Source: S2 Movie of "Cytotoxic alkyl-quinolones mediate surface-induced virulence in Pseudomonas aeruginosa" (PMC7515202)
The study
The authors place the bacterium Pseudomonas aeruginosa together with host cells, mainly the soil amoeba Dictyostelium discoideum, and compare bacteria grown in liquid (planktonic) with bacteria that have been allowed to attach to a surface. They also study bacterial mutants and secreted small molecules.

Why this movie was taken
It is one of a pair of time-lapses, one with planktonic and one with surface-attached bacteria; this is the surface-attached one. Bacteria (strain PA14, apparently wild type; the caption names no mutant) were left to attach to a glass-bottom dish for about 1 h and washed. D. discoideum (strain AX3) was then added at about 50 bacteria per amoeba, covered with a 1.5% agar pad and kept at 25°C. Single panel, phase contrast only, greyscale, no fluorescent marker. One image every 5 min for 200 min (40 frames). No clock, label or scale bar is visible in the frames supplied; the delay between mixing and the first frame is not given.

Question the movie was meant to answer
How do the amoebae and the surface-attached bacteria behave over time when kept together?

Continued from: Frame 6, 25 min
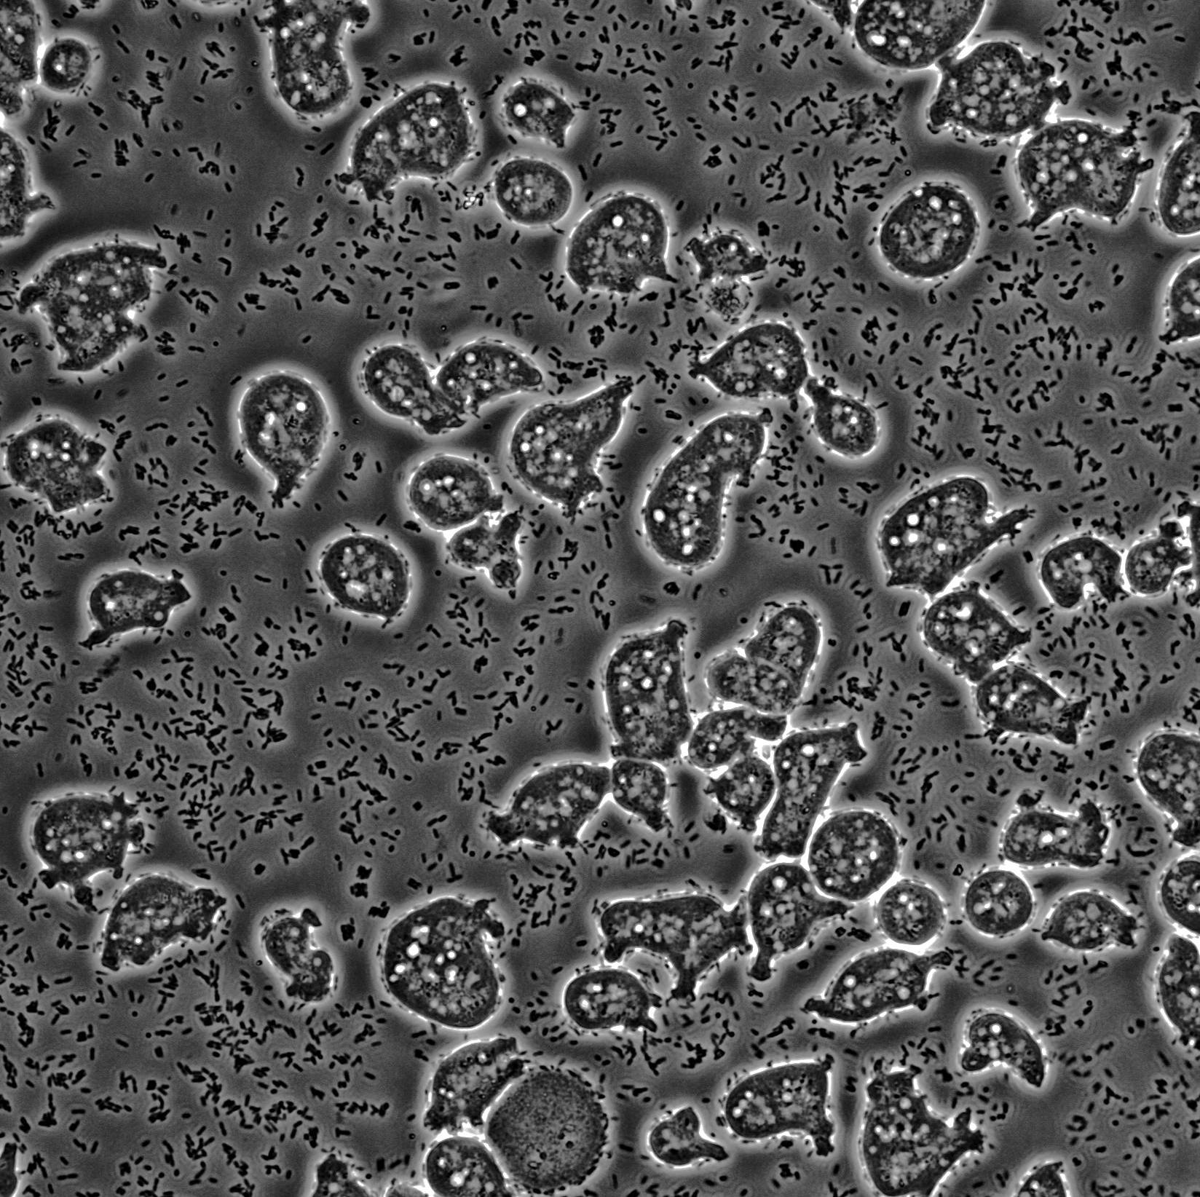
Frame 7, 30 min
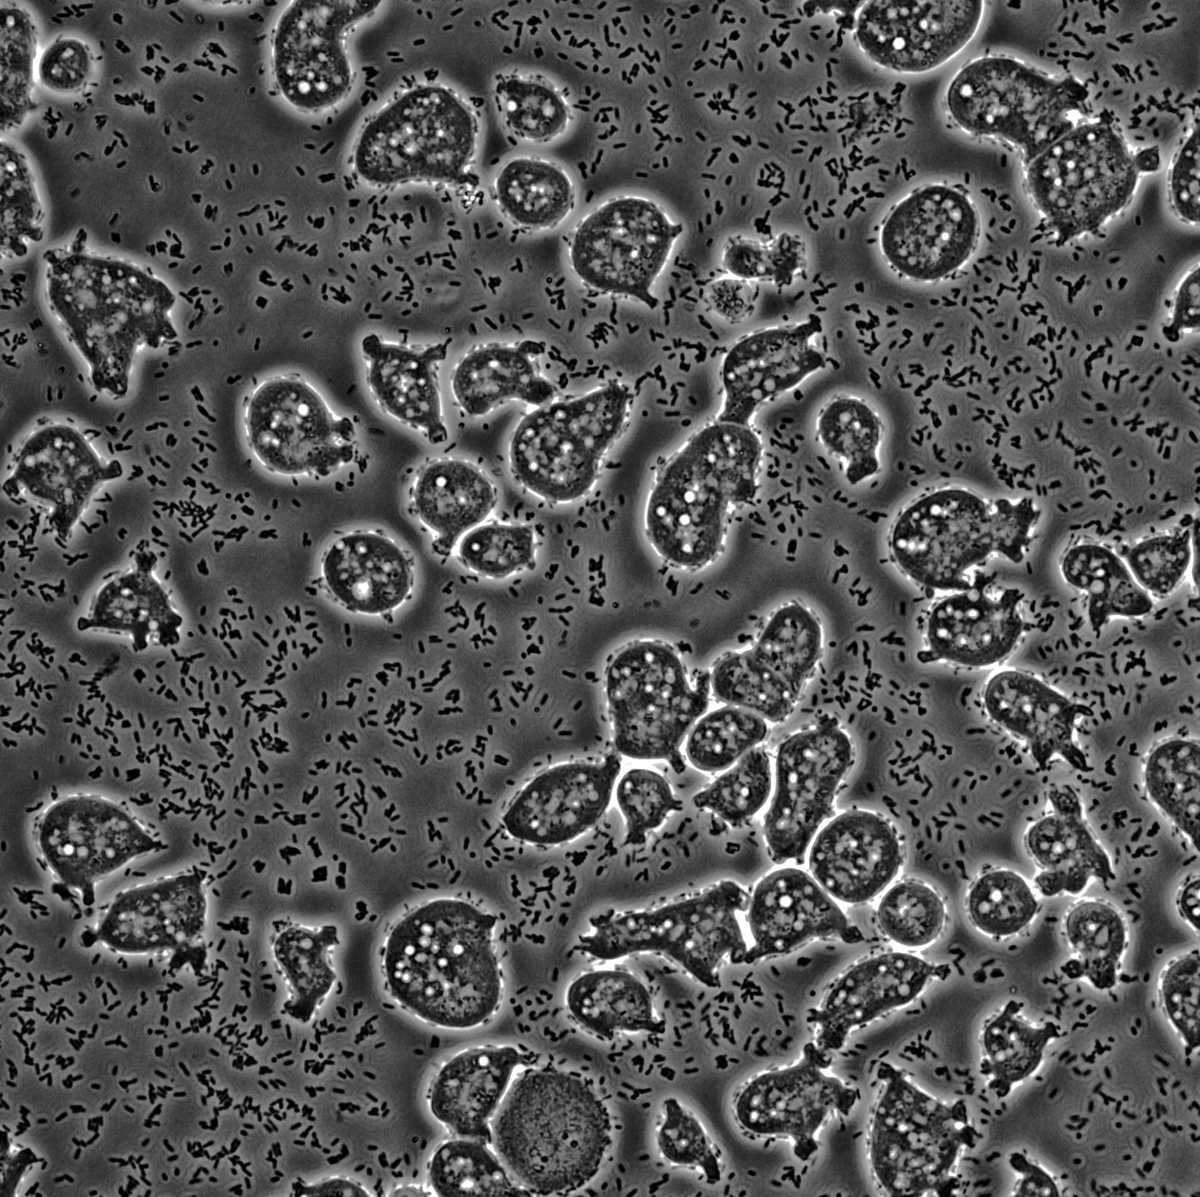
Most amoebae are still driving local cycles of protrusion and contraction, while a minority stay rounded, so activity increasingly differs from cell to cell. The crescent-shaped cell at lower right has become star-shaped, and the lowest of the three right-hand neighbours has split one end into a fork. The small cell right of centre has let go of its neighbour and drawn its neck into a blunt tail. The deep pocket near the right edge has closed or opened out, with no prey visibly enclosed.

The rounded cells, including the recently formed disc, have barely moved and show no clear recovery. Their vacuoles and borders remain intact, so they are quiescent rather than lysed; five minutes cannot separate a pause, mitosis or early stress.

The faint remnant stayed put as the small cell beside it shifted away, supporting its being a separate body. The textureless amoeba is slightly flattened against its neighbour, probably passively. Rods still line margins, without obvious new clearing or microcolonies.

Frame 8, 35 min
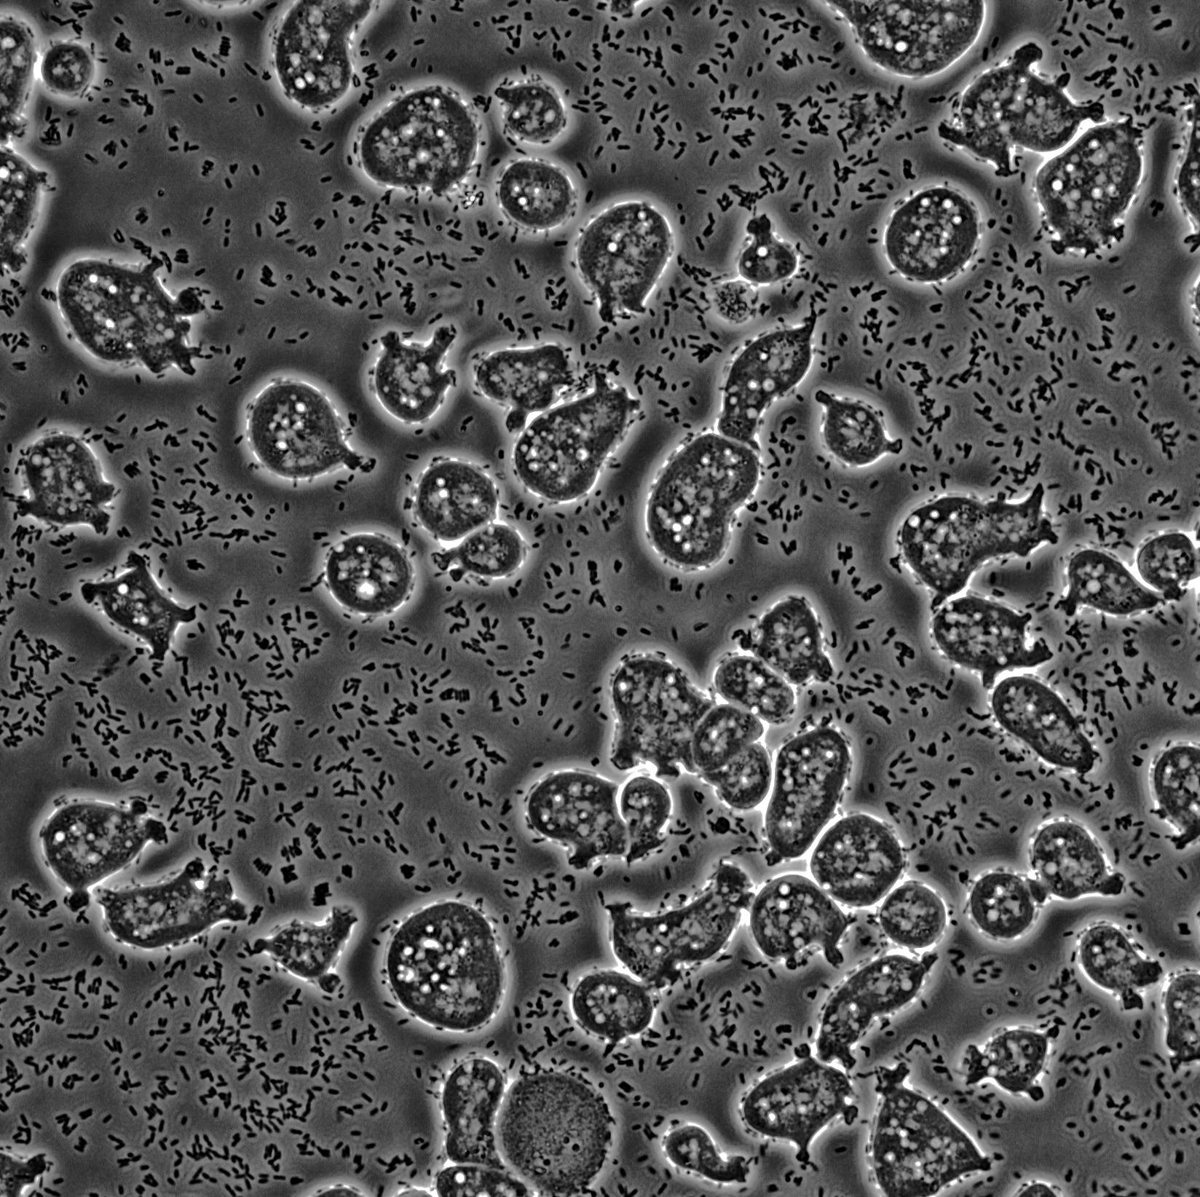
Most amoebae can still both retract and rebuild protrusions, so the rounded minority does not yet mark a general shutdown. The forked right-hand cell has absorbed its prongs into a smooth oval with one dark tail, while the bean-shaped cell at upper right has done the reverse and become star-shaped. Probably actin assembly and myosin-driven retraction are still trading off within each cell.

The two-lobed body at the top of the central cluster separates into two cells. They already lay side by side as distinct amoebae at 20 min and were only pressed together at 25 and 30 min, so this is release of a contact and not cell division.

The lower-right disc and the round upper-right cell have stayed round for at least 10 and 15 min without cleaving. That makes mitotic rounding less likely, leaving a pause or early stress; both keep their vacuoles.

The textureless amoeba looks rounder as its neighbour narrows beside it, supporting passive deformation. The faint remnant persists, and rods show no clear grazing or microcolonies.

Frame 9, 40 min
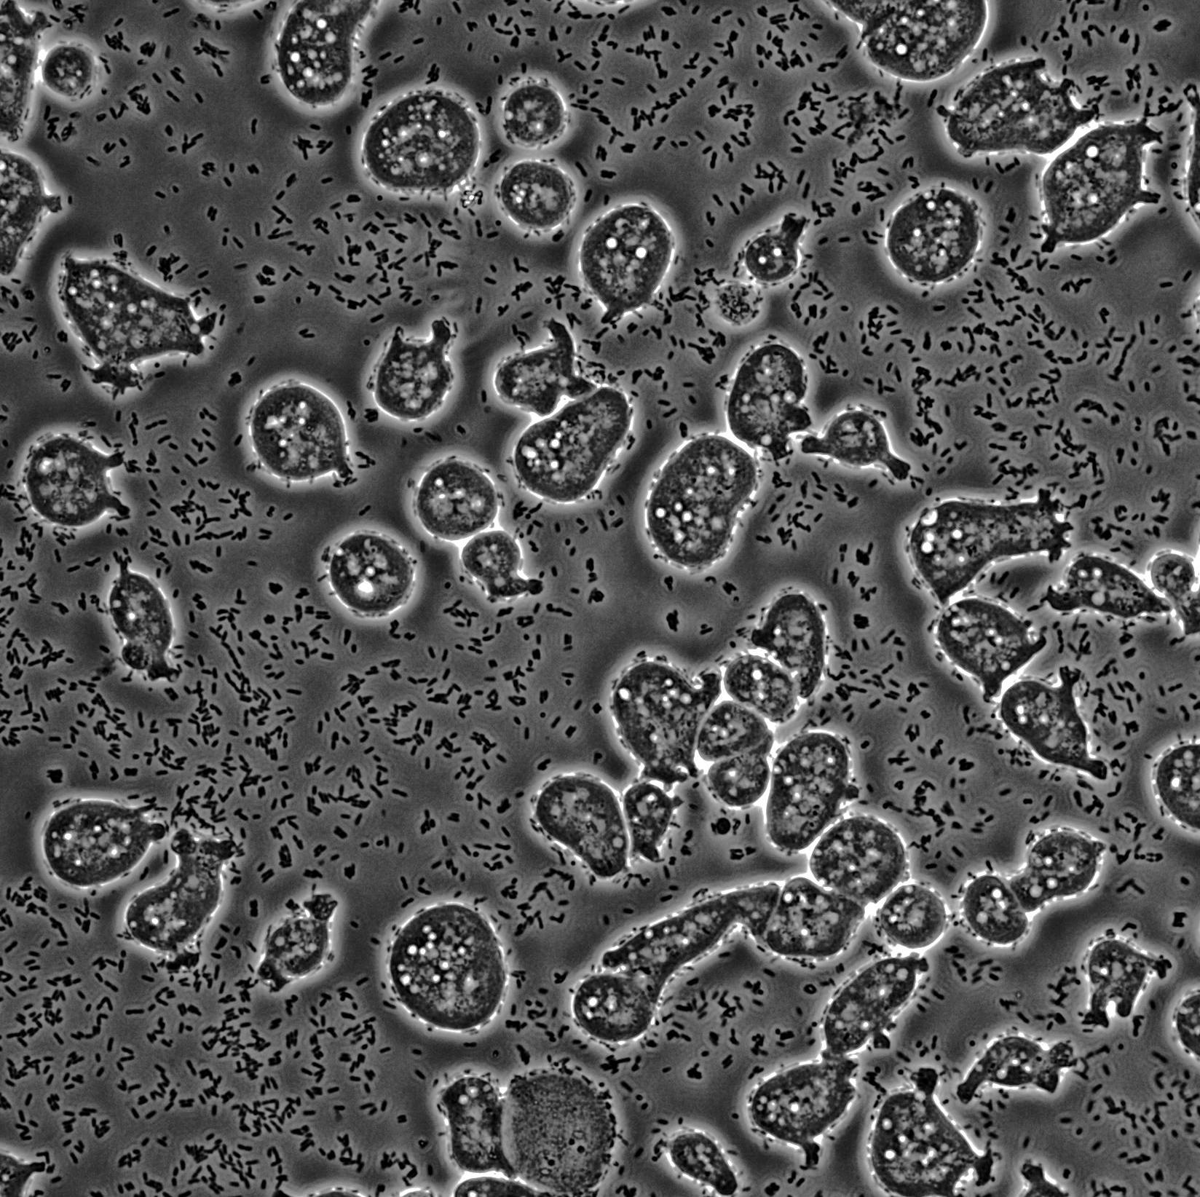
Protrusive force is still available to most amoebae, and some now push hard enough to stretch themselves or dent their neighbours. A cell below the central cluster has drawn out into a long, smooth body wedged between two others. At lower right, one cell has pressed a broad lobe into the disc that had stayed round. The disc's new flat side is therefore probably passive, and does not show that it has recovered its own motility.

The right-hand cell that had become a smooth oval has regrown two prongs, and one near the right edge has opened a deep notch much wider than a rod. Against this, a small cell at upper centre has withdrawn its hook and become nearly circular, while the round upper-right cell remains so after 20 min. Both keep their vacuoles and borders, so a pause or early stress remains possible, without lysis.

The textureless amoeba yields again where its neighbour widens, as an inert body would. Rods still line margins, with no clear uptake or clearing.

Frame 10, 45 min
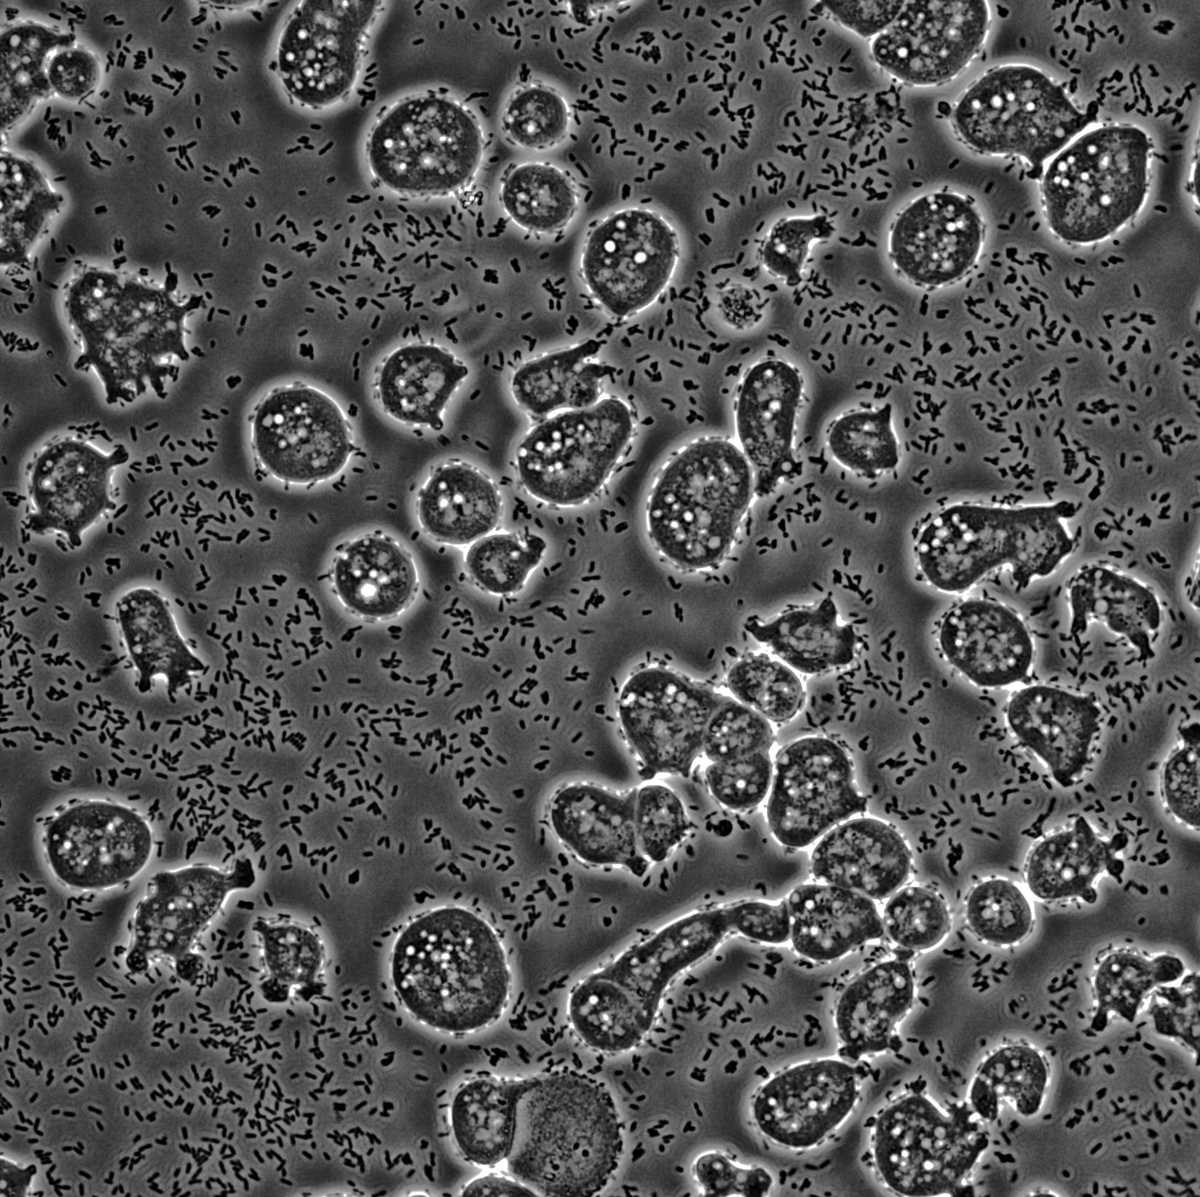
Amoebae still switch their cortex on and off one by one, but as a population they are slowing: the outline change in one 5-min interval, about 29% of the amoeba footprint at the start, is now about 21%, and more cells are discs than at 20 min. At upper right, two spiky neighbours have withdrawn their prongs into smooth outlines, as has the repeatedly forking cell on the right. Against the trend, the smooth oval atop the central cluster has grown three corners, and the large cell at far left has become ragged along its lower and right margins. A cell near the lower right has curled around a notch much wider than a rod, again more like a macropinocytic cup or a gap between lobes than a cup fitted to one bacterium.

The lower-right disc became circular as soon as its neighbour withdrew its lobe, so it was passively dented and remains elastic and intact, though not motile. The stretched cell below the cluster is pinched near one tip, probably by local contraction. Its other, blunt end presses over a small round neighbour that was already there at 35 min, and a fine boundary still separates them.

The upper-right round cell and textureless amoeba remain in their earlier states. Rods show no clear clearing or microcolonies.

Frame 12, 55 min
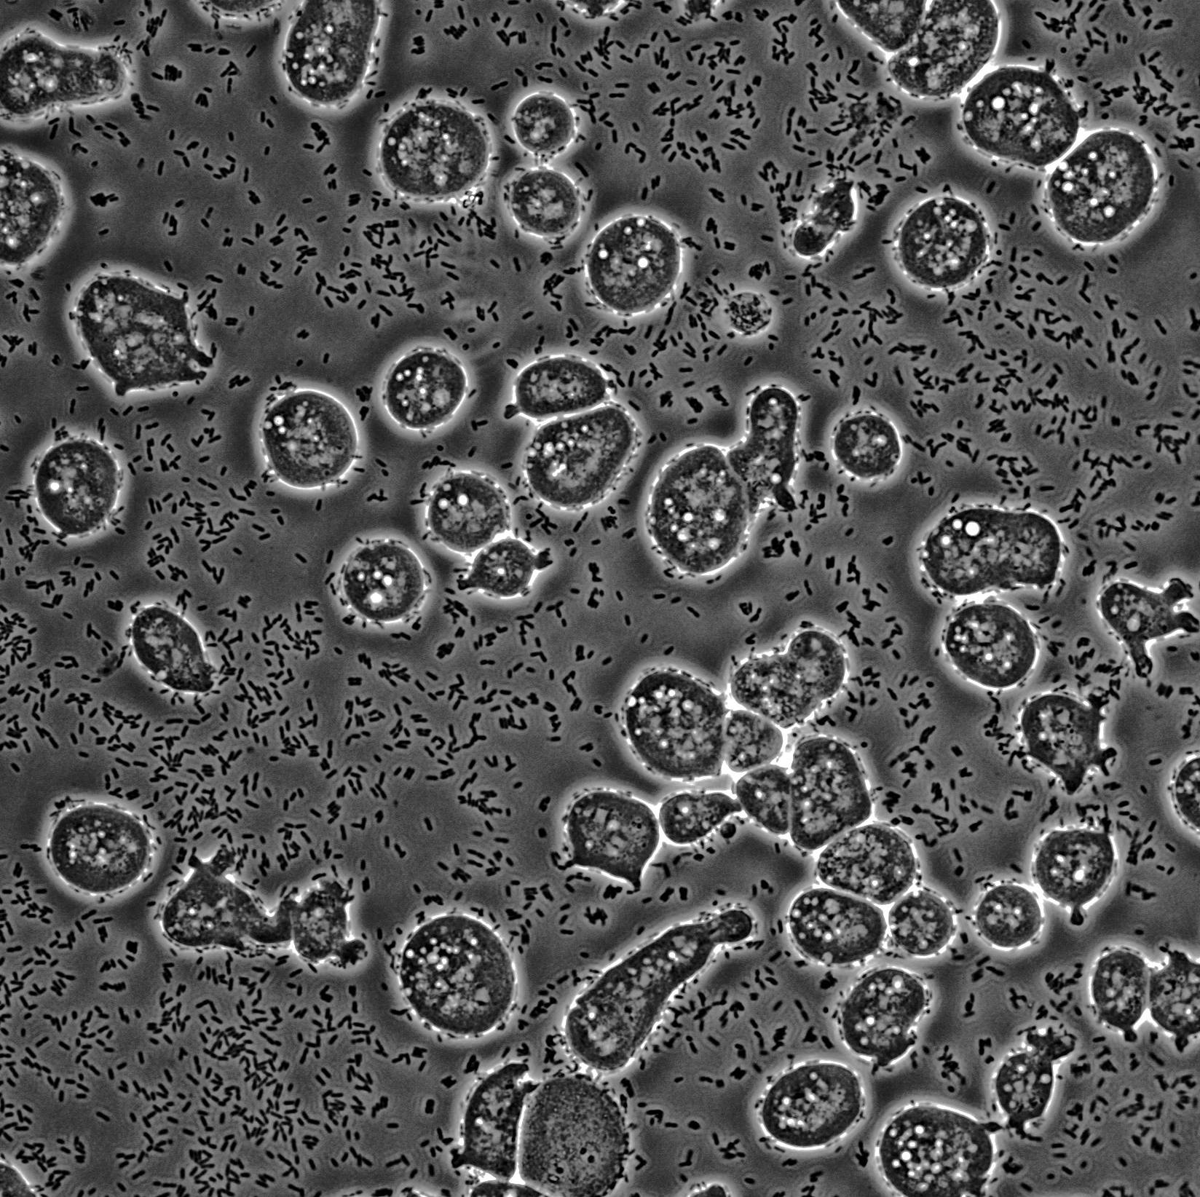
More amoebae are pulling in their protrusions than are extending new ones, so the slow drift toward rounding is now obvious. The corner-bearing cells near the left edge, left of the central pair and right of centre have each become nearly circular within 10 min, and the large ragged cell at far left has lost most of its spikes. Vacuoles and borders persist, so this is loss of protrusion, not lysis. Early toxin stress is possible, but earlier rounding reversed and this may too.

Other cells still spend actin. The lower-left pair has joined through a narrow contact, the small upper-centre cell has narrowed to a dumbbell, and a cell below the cluster opened and closed a notch, without visible uptake.

The stretched cell has withdrawn from the cluster and shortened with its knob still attached, which favours local contraction over division there. At its blunt end the small round neighbour is hard to make out under it, though a faint boundary was still visible at 50 min. At the upper-left edge, a large cell has likewise pressed onto a small round one that stood apart from it at 40 min.

The textureless amoeba stays inert, and rods remain abundant without clear clearing.

